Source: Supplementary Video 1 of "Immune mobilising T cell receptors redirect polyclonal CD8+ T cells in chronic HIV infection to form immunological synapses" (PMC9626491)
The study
The authors test ImmTAV molecules, soluble bispecific proteins that join a high-affinity T cell receptor for an HIV Gag peptide on HLA-A*02:01 to an anti-CD3 fragment. They ask how human CD8+ T cells of any specificity behave towards antigen-bearing target cells when the molecule is added.

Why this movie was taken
It is the live counterpart to confocal images of fixed cells. Jurkat T cells made to express HLA-A2 and infected with HIV-1 IIIB were mixed 1:1 with primary CD8+ T cells from an HIV-naïve donor, plus 5 nM of the ImmTAV m121. One transmitted-light view, no fluorescent marker; the cell types are told apart by size, Jurkat cells being larger than primary CD8+ T cells. The printed clock (min:s) runs from 00:04 to 29:44; the legend puts its zero at 15 min after co-culture began. The methods give one image every 2 s; the file seems to hold fewer distinct images (about one per 4 s), so the interval is unsure. No scale is given.

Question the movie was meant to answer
How do the CD8+ T cells and the infected target cells behave towards each other over about 30 min, and does the state of either cell type change?

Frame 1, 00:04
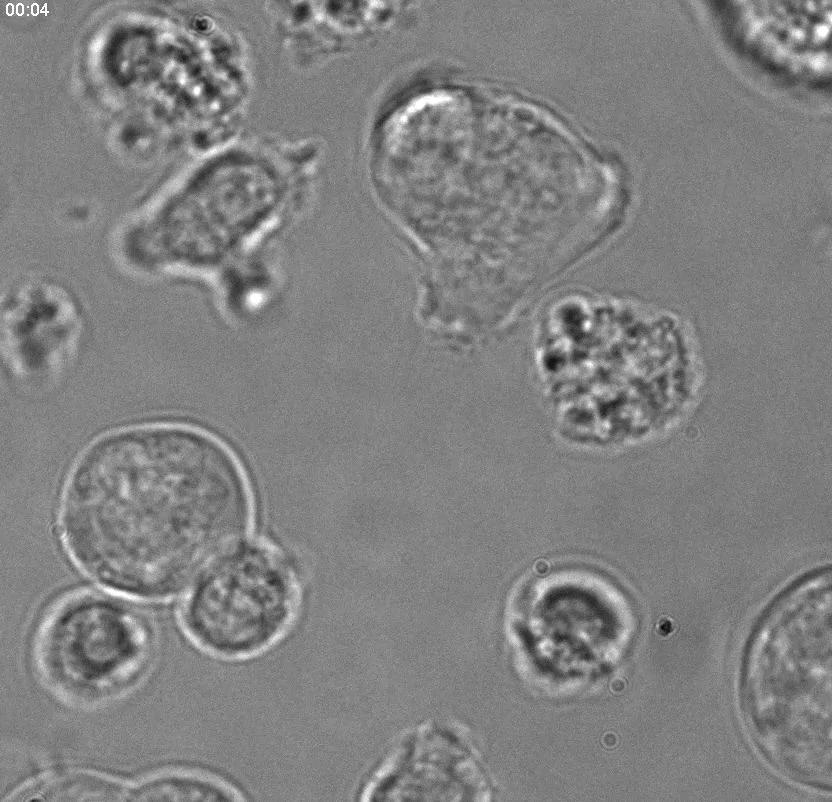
The system is a killing assay in which primary CD8+ T cells from an HIV-naïve donor are redirected against infected Jurkat cells. Infected Jurkats can present Gag peptide on HLA-A2. The TCR end of m121 binds that complex and its anti-CD3 end engages CD3 on any nearby CD8+ T cell, so the T cell's own specificity is bypassed. In conventional cytotoxic T cells, CD3 triggering halts crawling, builds an actin-supported synapse, and brings the centrosome and lytic granules to the contact, where perforin and granzymes are released. The experiment asks whether m121 makes these T cells search, attach and kill.

About 15 min into co-culture, the cells are already in mixed states. One large, smooth, round cell, a Jurkat by size, keeps an intact outline and fine-textured cytoplasm, while two small, probable CD8+ T cells sit against it. The T cell in the close-up is pressed broadly onto it, consistent with an early conjugate, although a still image cannot show signalling or granule release. Another small cell is elongated with projections, as crawling T cells are, and a large cell nearby is drawn out into a blunt protrusion. Several coarsely granular cells look damaged or dying, but whether T cells, HIV or handling caused this is unknown. Infection and m121 binding are not visible here.

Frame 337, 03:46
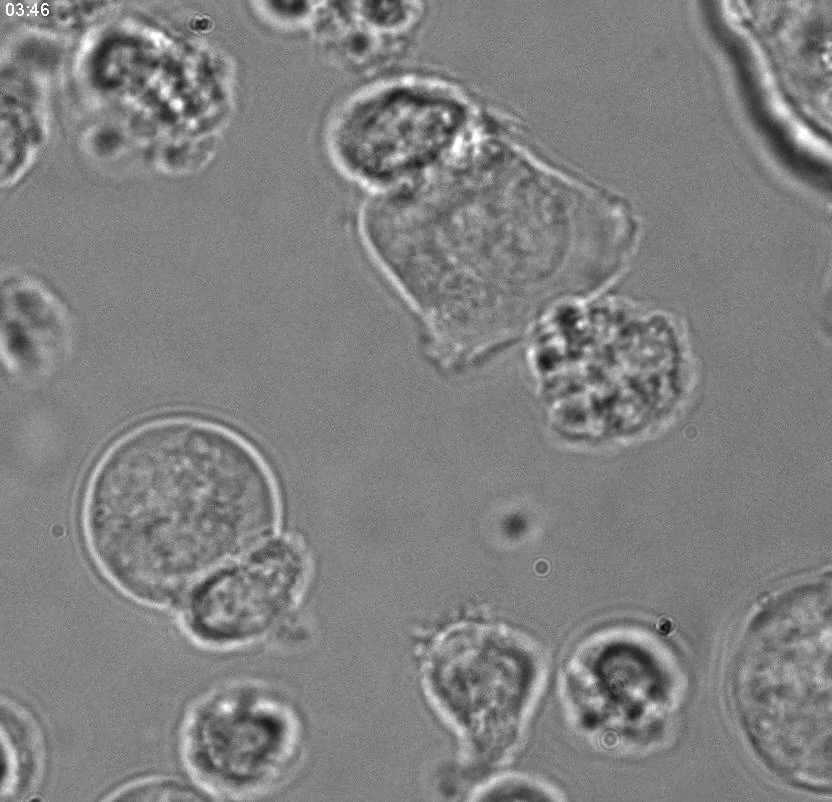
The CD8+ T cells are now going from searching to attachment. The elongated cell, probably a primary CD8+ T cell, repeatedly remodels its protrusions, then touches the large, spread probable Jurkat at about 01:56 while still trailing a long uropod. By 02:34 it has lost that tail and rounded up against the target, but this is not yet a full stop: around 02:50 it stretches out again with a short tail and pushes up over the target's edge, as a T cell scanning a surface would. It rounds a second time by about 03:10 and stays so to 03:46, with a bright cluster of folds or granules at the contact from about 02:55. Loss of migratory polarity fits a CD3 "stop" signal through m121, though adhesion alone could do the same and the movie shows no m121-free control.

On the round Jurkat, one T cell keeps its hold and flattens into a broader contact, probably through integrin adhesion and actin spreading. The other small cell separates by about 01:56, so its earlier touch was not a stable conjugate. Another small cell crawls into view with a ruffled front and narrow rear, apparently still searching. Both engaged targets keep intact outlines without obvious blebbing, so attachment precedes any visible killing here.

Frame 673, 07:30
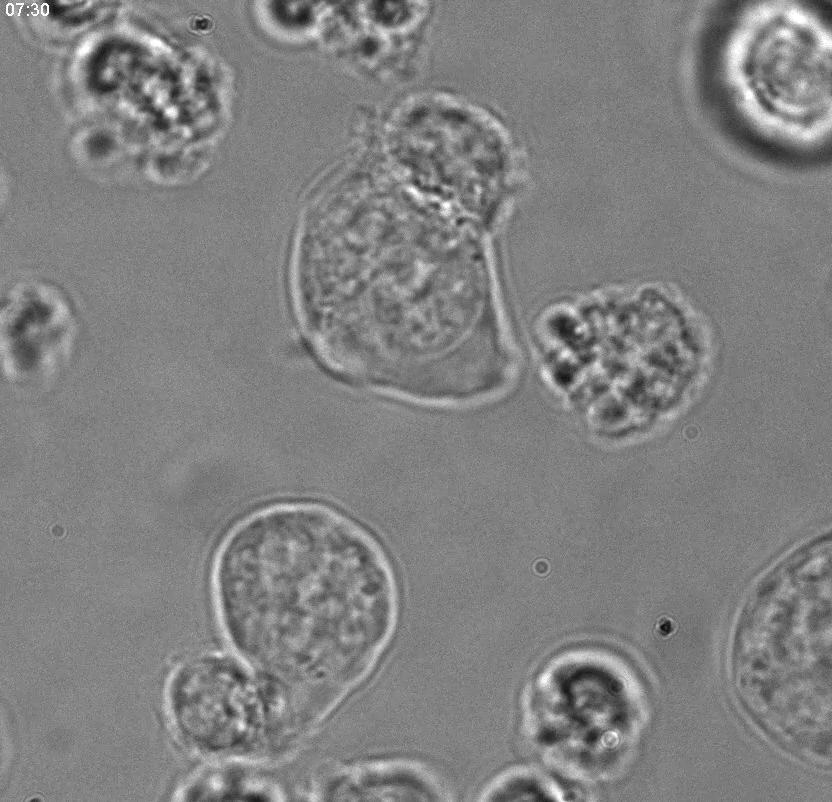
The two conjugates are holding for minutes while both targets change shape, so these contacts are durable but still mechanically active. The T cell on the spread, probable Jurkat keeps a broad interface, lined by the bright granules or folds seen since it settled, and ruffles at its free edge by 07:30. Its target draws in its angular corners, becomes more compact and loses contact with the granular cell by 07:30. The other T cell also stays attached as its pair shifts and the contact moves around the Jurkat. This formerly round target becomes pear-shaped, tapering toward the T cell. Actin-driven pulling by the T cell could do this, but so could the target's own cortical contraction or motility, or early injury. Neither target visibly blebs or lyses; their interiors look coarser, though focus may contribute.

The free, probable CD8+ T cell brushes a granular cell at about 04:24, repolarises and sends its ruffled front to the T cell of the lower conjugate by 05:56. It pulls back within about 15 s, touches again around 06:40–06:55 and has moved off by 07:30. For most of this time its tail stays stuck to a small round neighbour, so a tether as well as weak engagement may keep it from the target; proximity alone does not arrest it.

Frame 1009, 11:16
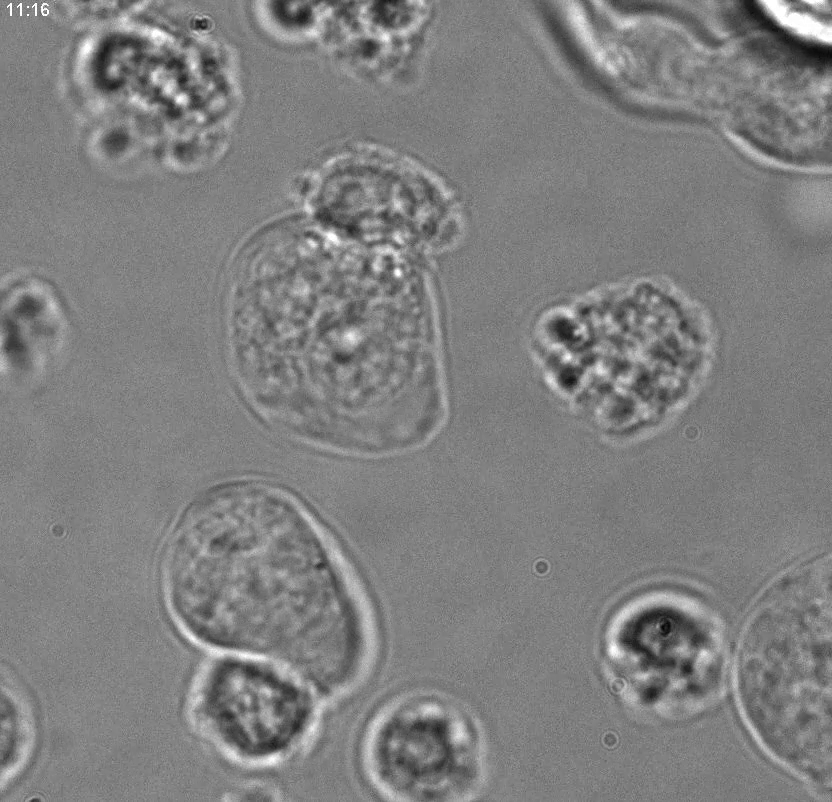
Both T cells are holding and reshaping their contacts, now for roughly nine minutes or more. The upper T cell ruffles, contracts into a small, bright, rounded body at about 09:05–09:15, then spreads again and by 11:16 lies flattened across the target in a broad cap, as expected of an actin-driven synapse. Bright granules or vesicles remain in the contact zone throughout and gather into a tighter cluster at one end of it from about 10:30; their longer presence means that they are not a new sign of degranulation. The target's cytoplasm looks coarser and its bright rim fades. Spreading into a thinner cell, or focus, could explain this; early perforin-related membrane damage and water entry would be another possibility, but there is no blebbing or rupture.

The lower target bends into a kidney shape by 09:24, with its surface indented around the T cell, which stays attached but becomes rounder. Its smooth, intact border suggests that deformation alone is not death. Other small cells come close without forming a clear, broad contact.

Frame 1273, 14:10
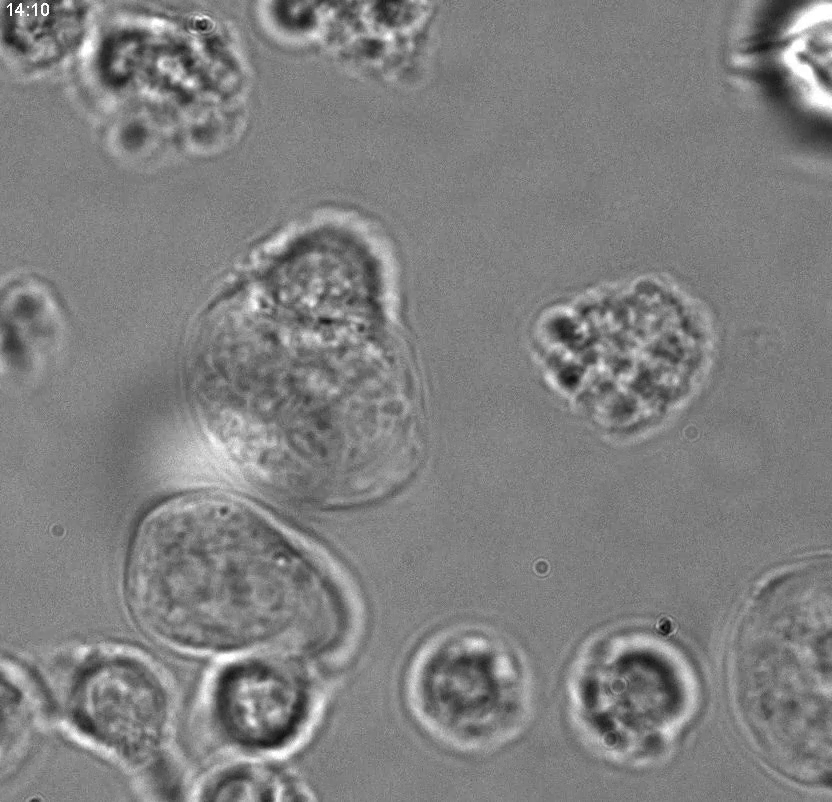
The upper T cell is still working on its target, which stays spread and shows no clear injury. The T cell pulls back from its flat cap into a rounder body by 12:44, then by 14:10 spreads again and sits deep in the target's surface. Such cycles fit actin remodelling at a maintained synapse. Bright granules at the contact condense to one or two spots around 11:44–12:50, then disperse; they could be secretory vesicles or membrane folds, so they do not prove degranulation. The target stays low in contrast with a thin, complete rim, as a thinly spread cell would, so its paleness says little about membrane damage. The faint round outlines and arcs inside it are more likely its nucleus and folds in a granule-poor cytoplasmic sheet than vacuoles. The haze beside it at 14:10 is probably an out-of-focus object, not leaked contents.

The lower T cell rounds further but remains attached, while its target, now touching the upper one, keeps a crisp border. Another small, tailed cell crawls up beside this T cell and reaches toward the target's flank at about 13:54 without holding it, and a small cell beside a different large cell drifts away, so contacts remain selective.

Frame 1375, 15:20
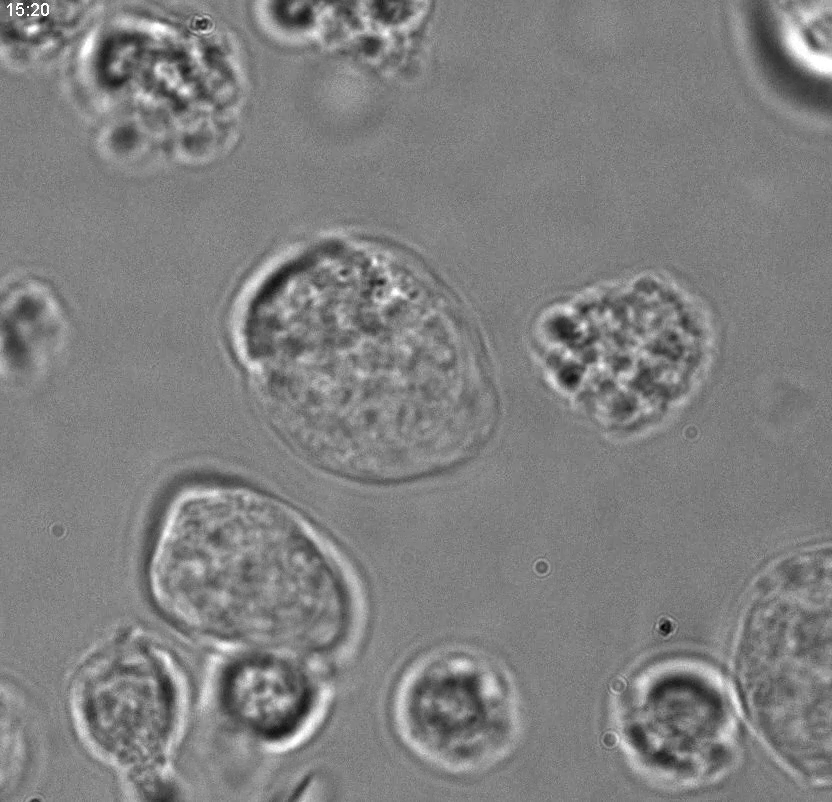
The upper T cell is respreading over its target: between 14:24 and 15:20 it flattens from a domed body into a thin crescent, until T cell and target share one smooth oval outline. Actin-driven spreading probably drives this, though rotation or softening of the target could help; darker texture inward of the crescent suggests that part of the T cell also lies over or under the target. The granule cluster, at first under the T cell, is left beyond the crescent's end from about 14:55, so it may not belong to the T cell at all. The target remains pale but keeps a continuous border. The haze vanished by 14:24 with no leak visible.

The upper pair separates from the lower target, so those two targets were only touching. The lower T cell stays round and attached, while its target becomes more angular, with a crisp edge. The tailed cell retreats and returns beside this T cell, still motile and not arrested. A small granular cell reaches another large cell, but this may be drift.

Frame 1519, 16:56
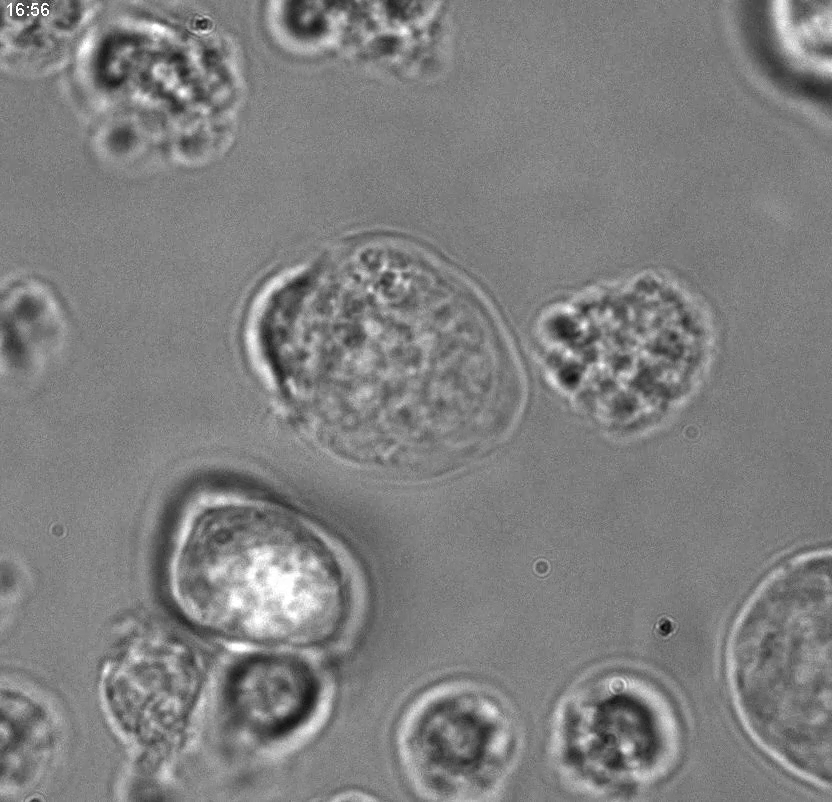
Both conjugates persist, and the upper pair now goes through a reversible contraction. From about 15:30 the target draws in and its border becomes thick and dark, with the T cell overlapping it as a rounded, granular body until about 15:56; by 16:20 the target has spread again with a thin rim. Cortical actomyosin contraction would do this, and recovery within a minute shows that the target is still mechanically competent. At 16:24 a notch with small projections separates the two cells, and by 16:56 the T cell is again a thin crescent. The vesicle cluster persists but stays beyond the crescent's end, so it may belong to the target, which weakens its link to T cell granules. The target does not rupture.

The lower T cell remains round and attached, while its target shrinks modestly, perhaps through cortical contraction or early volume loss. Its interior brightening by 16:56 is an out-of-focus object passing over it, since the same glare lay beside the upper pair seconds earlier, so it is not a sign of death; its edge remains crisp. The tailed cell probes beside this pair, still motile. The small granular cell separates from its large neighbour by about 16:10, so that contact was transient.

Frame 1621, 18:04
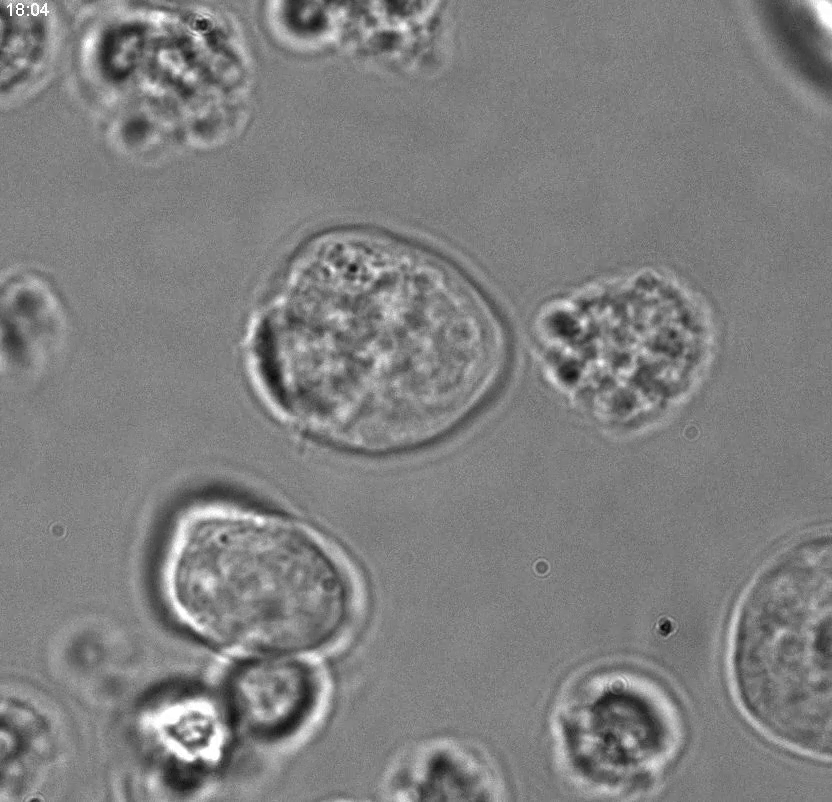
The upper conjugate is contracting while its T cell keeps hold, and its target shows no sign of rupture. The target spreads enough to touch the granular cell at about 17:30–17:40, then draws in; by 18:04 it is more compact and its border is darker and sharper. The lower pair's contrast stays the same, so this is probably cortical contraction with the cell becoming thicker, rather than a general focus shift. Ongoing swelling should do the opposite, which weakens my earlier suggestion of perforin damage without excluding it. The T cell narrows to a shorter, flat strip at the contact, while the vesicle cluster stays apart from it, more likely in the target.

The lower target's brightness was gone by 17:06, supporting something passing overhead, not death. Its round T cell stays attached. Beside them the tailed cell cycles between flat and compact, bright forms, probably by actomyosin contraction and respreading, so it remains active without forming a clear contact with the target.

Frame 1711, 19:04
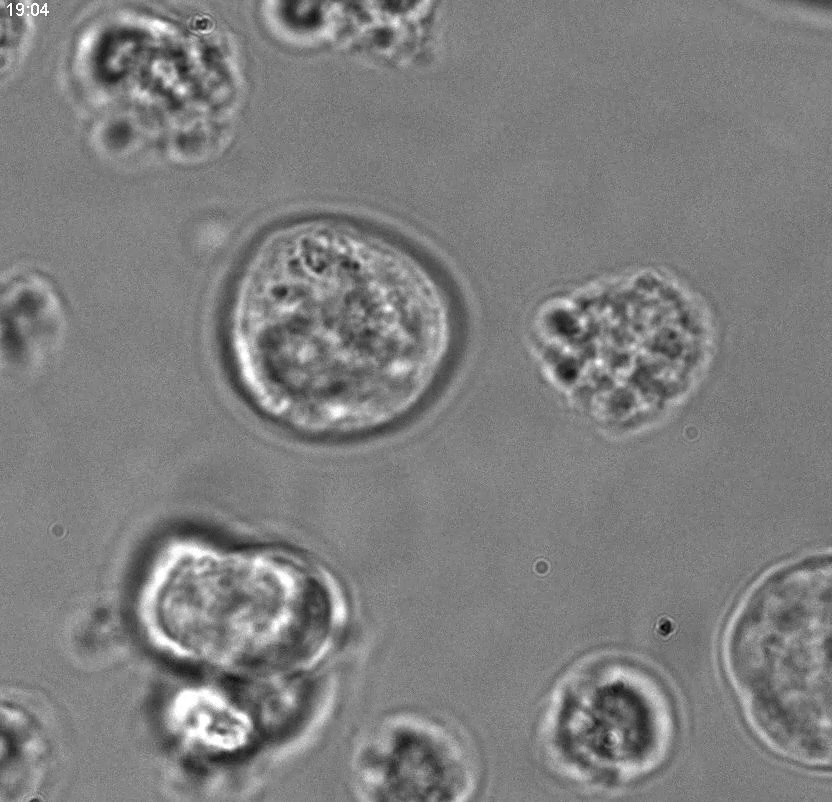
The lower target, quiet until now, abruptly changes shape, the sharpest change in either target so far. Until about 18:44 it keeps a smooth, angular outline with its round T cell attached. By 18:54 a bright indentation forms on the side away from the T cell, and by 19:04 a bright internal boundary sets off a darker lobe at one end. Strong cortical contraction bulging cytoplasm into a bleb-like lobe could do this, as early injury might, but so could folding or tilting of the cell. No rupture is visible. The T cell loses definition, probably shifting focal plane. Meanwhile the tailed cell stretches away, then returns and compacts against this pair.

The upper T cell stops being a separate crescent by 18:24, and a rounded dark area appears within the pair's shared outline, so it has probably moved over or under its target. The pair rounds up with a thick, continuous rim, fitting further contraction rather than lysis.

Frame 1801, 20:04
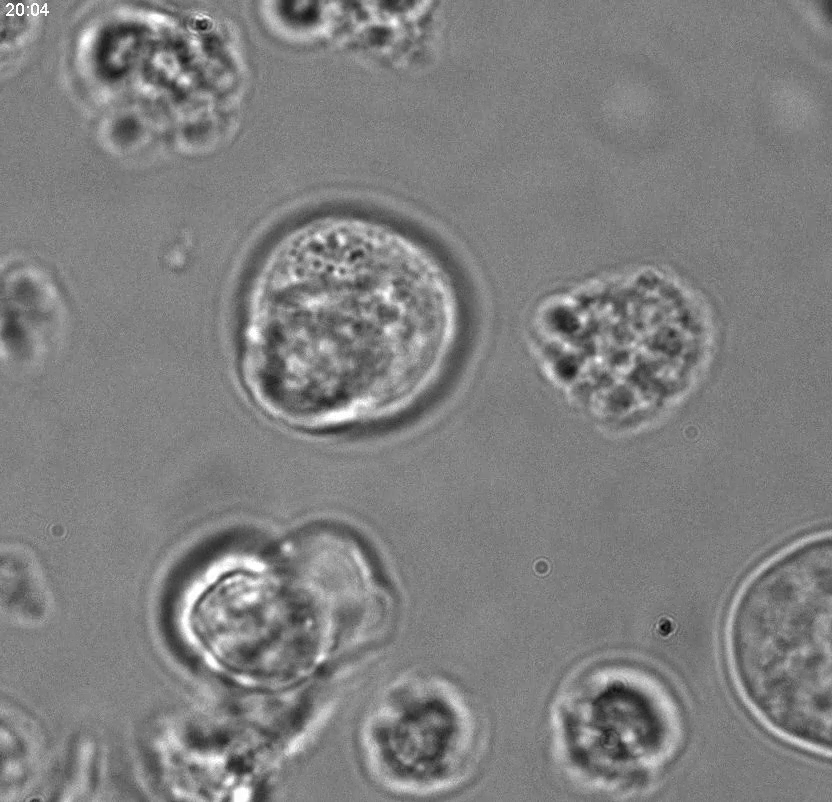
The lower target is now blebbing, the clearest sign of injury in either engaged target so far. After little change to 19:14, a small rounded bulge rises by 19:24 on the side away from the T cells, where the surface had been indented. From about 19:34 a neighbouring stretch of membrane peels away in a double contour, and by 19:44 it balloons into a smooth, almost organelle-free dome that takes in the first bulge. By 20:04 the dome is broader, paler and irregular, while the granular body becomes smaller and rounder. Cortical contraction probably drives cytosol into membrane detached from its actin cortex, with water entry perhaps enlarging it. This makes folding or tilting a less likely explanation for the 19:04 change. It fits perforin/granzyme attack, but the movie cannot show that cause, and the body keeps its outline, so lysis is not established.

Beneath it, the small cells, probably T cells, spread and ruffle, with overlapping outlines that obscure which one holds the contact. The upper target stays rounded and unblebbed; the dark area persists on the opposite side from the vesicle cluster, consistent with an overlapping T cell.

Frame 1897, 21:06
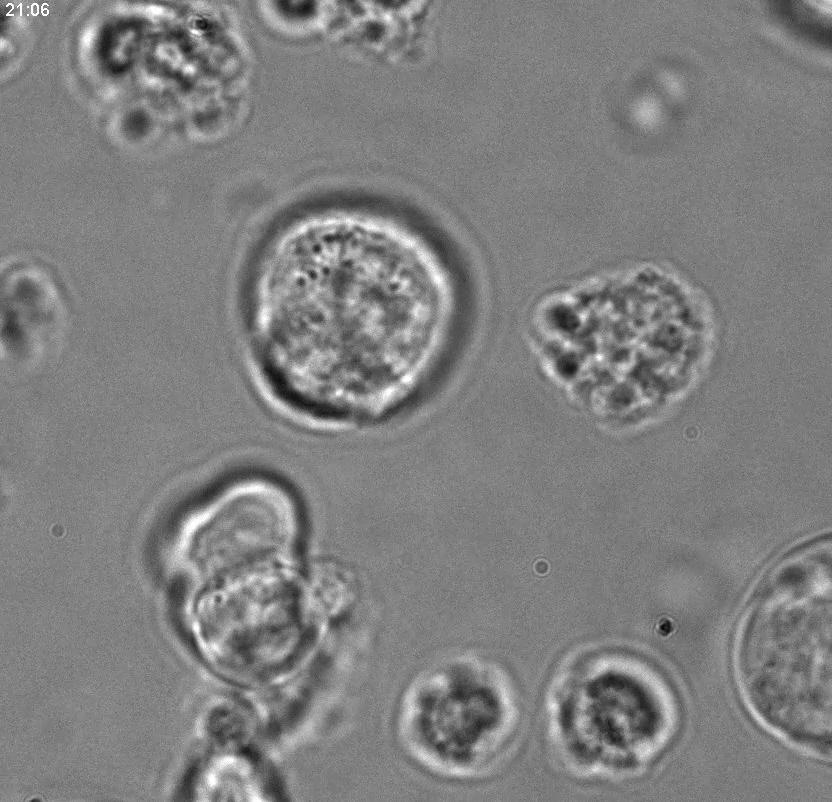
The lower target is now blebbing in cycles, so its cortex is still contracting and repairing itself rather than the cell simply swelling. Its first bleb pushes out a fresh, thin-walled bulge at 20:14 and rounds into a smooth dome by 20:36. It then shrinks, becoming small and granular by 21:06. As it retracts, a second bleb starts at another site by 20:46 and becomes a large lobe within about 10 s.

Actomyosin pressure probably drives cytosol through weak spots, and actin regrowing under the membrane pulls each bleb back. Faint arcs inside the second lobe could be successive cortex remnants. Retraction makes water entry a less likely main cause than I suggested, and argues against lysis so far. The pattern fits apoptotic blebbing after granzyme delivery, but stressed live cells also bleb.

Beneath it, a small cell compacts again. The upper pair stays round and unblebbed; its dark area fades as a dark crescent forms at the same margin, possibly the T cell flattening again.

